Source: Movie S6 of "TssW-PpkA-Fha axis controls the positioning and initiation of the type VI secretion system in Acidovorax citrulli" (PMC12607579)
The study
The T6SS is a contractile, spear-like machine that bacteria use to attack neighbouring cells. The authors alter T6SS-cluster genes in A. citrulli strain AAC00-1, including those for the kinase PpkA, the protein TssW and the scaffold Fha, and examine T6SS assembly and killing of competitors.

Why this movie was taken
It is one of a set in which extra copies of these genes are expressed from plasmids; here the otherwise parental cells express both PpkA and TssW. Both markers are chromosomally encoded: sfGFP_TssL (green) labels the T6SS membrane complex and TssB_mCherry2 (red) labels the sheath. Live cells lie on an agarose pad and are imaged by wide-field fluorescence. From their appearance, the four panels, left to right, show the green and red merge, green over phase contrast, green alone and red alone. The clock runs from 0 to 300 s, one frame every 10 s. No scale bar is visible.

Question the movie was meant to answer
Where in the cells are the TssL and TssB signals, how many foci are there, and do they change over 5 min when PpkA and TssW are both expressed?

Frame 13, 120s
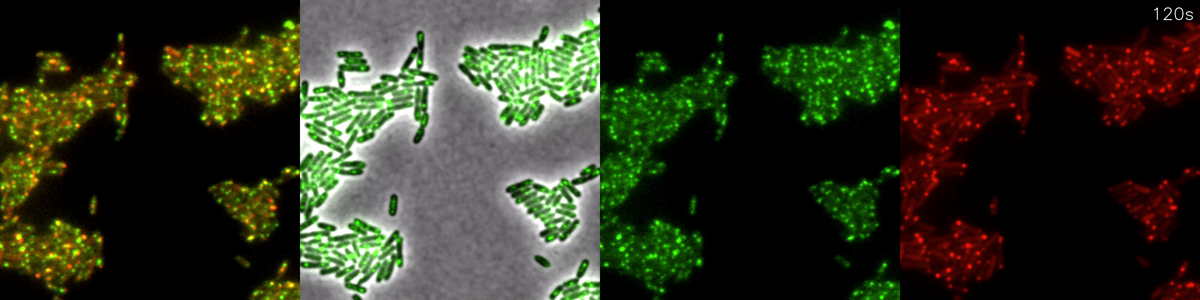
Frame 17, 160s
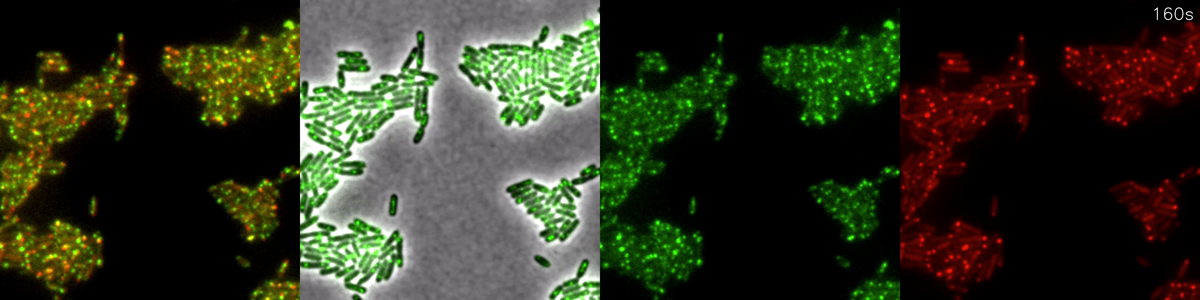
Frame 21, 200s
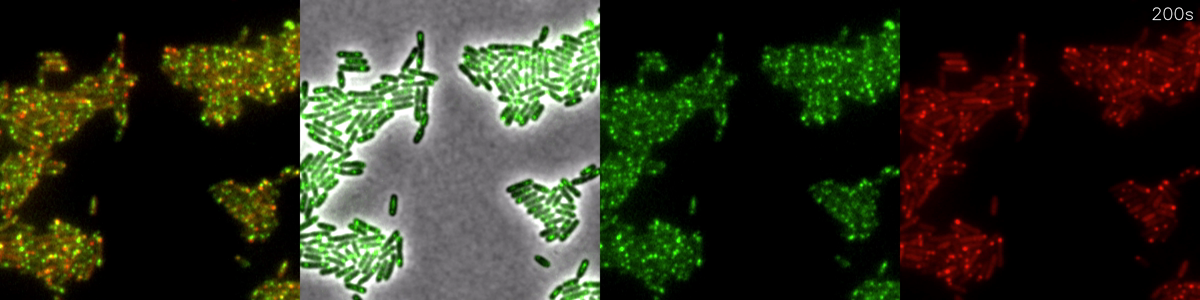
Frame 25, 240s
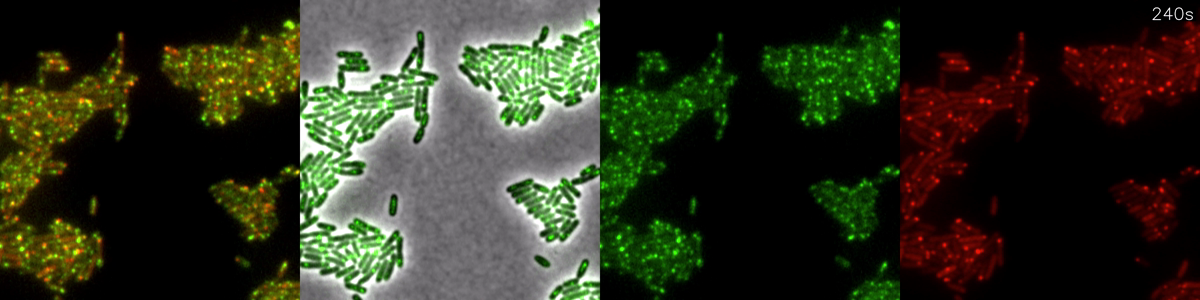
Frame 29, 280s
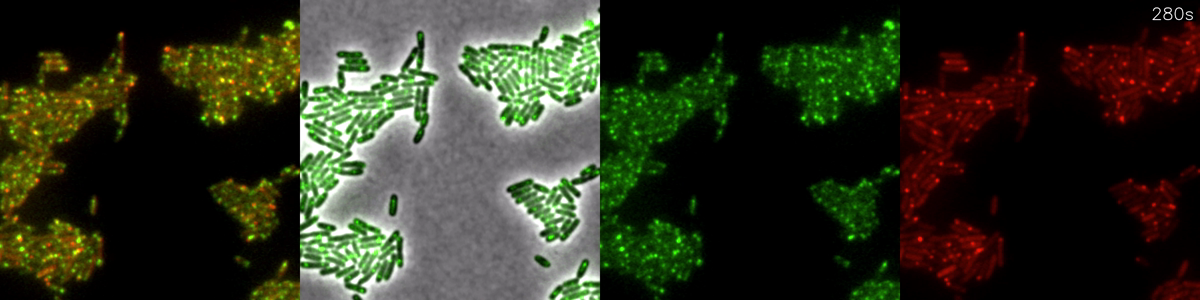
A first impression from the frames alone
An untouched cell gathers TssL at a pole, puts TssB on it, and the TssL fades first. Seen (as followed in the notes): TssL gathers at one pole from about 140 s and is brightest at 170 to 190 s. TssB is even until 170 s, then forms a focus there at 180 s while the cell body dims. TssL at the site fades by 220 to 230 s although TssB stays. Known: in T6SSs the membrane complex forms before the sheath, and in E. coli it can stay through several sheath cycles. Inference: this is a new site built without a touching neighbour, and its membrane complex may be short-lived or partly disassembled while a sheath is still present. It contrasts with the near-fixed TssL foci in the packed cells. It is one dim cell, so focus drift, bleaching or a tilted pole could mimic the TssL loss.

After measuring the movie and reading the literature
Weapon's membrane anchor fades while its sheath stays
In one lone plant-pathogenic bacterium, the membrane anchor protein of its molecular spear gathers at a pole, the sheath protein collects there 30-40 s later, and the anchor signal then fades while the sheath stays; in packed cells of most of the study's strains such anchor loss follows sheath formation more often than chance, though most anchors stay.

Not testable here, and so first: without z-stacks, faster frames, a pppA mutant or a ClpV label, these movies cannot show whether the sheath had fired, or why TssL leaves.

The T6SS is built from the membrane inwards: an anchor complex containing TssL, a baseplate, then a sheath containing TssB. The first reader saw one untouched cell do this at a pole, the anchor fading before the sheath.

The pixels confirm it in that one cell. TssL contrast at the pole is flat for 130 s (25 +/- 3), peaks at 48-50 at 170-190 s and is at baseline by 220 s. TssB collects there from 180 s, draws about 40% out of the cell body at constant total, and is still present at 300 s. Drift, defocus and bleaching do not fit. TssL could have moved rather than dispersed: the other pole brightens slightly as this one fades.

Is it more than one cell? I took one new TssB focus per site in six strains (469 sites) and compared TssL with the same sites at random times. Where TssL was present and TssB lasted 60 s, TssL fell by more than 40% in 58 of 315 events (22.4 expected, 99.5% limit 32.5), and rose in only 2 (12.0 expected). A wider window that tolerates small movements gives 44 of 357 (16.9 expected, limit 28). The full rise-and-fall under a lasting sheath is rare: 9 events, 2.0 expected.

The counts also limit the claim. About four in five sites keep most of their TssL. With the wide window the main movie itself is at chance (2 of 57, 1.2 expected), and so is PpkA+Fha. De novo TssL before the sheath is only marginally above chance, so most sheaths start on existing anchors. Pulses occur in packed WT, dtssW and empty-plasmid cells, so neither isolation nor the PpkA+TssW plasmid is needed.

The source paper shows TssL and TssB as stills, counts and one 50-s series, and plots TssB persistence; TssL lifetime and this order are not reported in what I read or viewed.

The nearest known result is P. aeruginosa, where baseplate protein TssK peaks 20 s before TssB and disappears after sheath onset. A Serratia model has the basal complex dissociate after firing, and Serratia fires without contact. E. coli baseplates instead stay with the sheath. What remains new is modest: TssL itself leaving under a lasting TssB focus in A. citrulli, in a minority of events.

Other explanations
1) Focus drift or tilt, about 7%: would dim both channels or shift phase; neither seen. Axial shift of TssL alone cannot be tested without z. 2) Bleaching or noise in the target, under 3%: smooth bleaching, five consecutive frames up. 3) TssL cluster moves away rather than disassembles, about 18%: pole B rises in frames 23-24 and cell green is flat, so this stays open in the target; across events, allowing a 3-px search radius lowers the losses from 58 to 44 and in the main movie from 7 to 2, so some losses are small movements or masked by neighbours. 4) TssB aggregate, not a sheath, about 10%: round, unresolved focus; rapid uptake of the cytosolic pool on a fresh TssL site and later weakening favour a sheath. 5) Something peculiar to isolated cells or to PpkA+TssW, about 5%: pulses occur in packed WT, dtssW and empty-plasmid cells; but isolated cells were never compared as a group, so a difference in rate is untested.

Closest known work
Nearest: PMC6657622 (opened): P. aeruginosa TssK (baseplate) forms transient foci, peaks 20 +/- 10 s before TssB and disappears after TssB onset; repositioning needs PppA. Same order and time scale; differs in protein (baseplate, not membrane complex), organism, and a contact trigger. PMC6082577 (opened): Serratia model in which the basal complex dissociates after firing; it predicts this, but the timed data are of TssB, not TssL. PMC4594159 (opened): Serratia TssL and TssB imaged; sheaths form on a subset of TssL sites, firing needs no contact; TssL positions near-fixed with fluctuating intensity. PMC4604203 (opened): E. coli TssF baseplate foci stay with the sheath through its cycle - contrasting behaviour. PMC10618060 (opened): model with moving or dissociating membrane complexes. PMC7545191 (opened): V. cholerae sheath initiation and termination; no TssL lifetime in the passages read. Left as new: direct counts of TssL itself leaving under a lasting TssB focus, in A. citrulli. Papers were read in passages and the search covers open papers only.

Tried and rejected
Went against the reading: (a) first detector missed the known target, so its negatives were discarded, replaced by one that finds it. (b) In the main movie loss is above chance only with the narrow window (7/42 v 1.8) and not with the wide one (2/57 v 1.2); S7 is not above chance either way (2/22; 0/26). (c) De novo TssL gain before TssB is only marginal: 41 v 28.9, limit 42; 32 v 21.6, limit 32, one per site; in the main movie it is 1 case, the target. So most sheaths start on TssL that was already there. (d) TssL spots without TssB also pulse (WT 19/582, S3 4/400); that control is biased because it picks peak brightness, so time-randomised same sites were used. (e) Isolated-versus-packed contrast not upheld. (f) The two dtssW pulses of a check lie beside brighter TssL spots. (g) The other lone cell has moving TssB foci and none after frame 17: not a repeat. Cannot be run here: z-stacks, faster frames, pppA mutant, TssJ/TssM or ClpV labels.

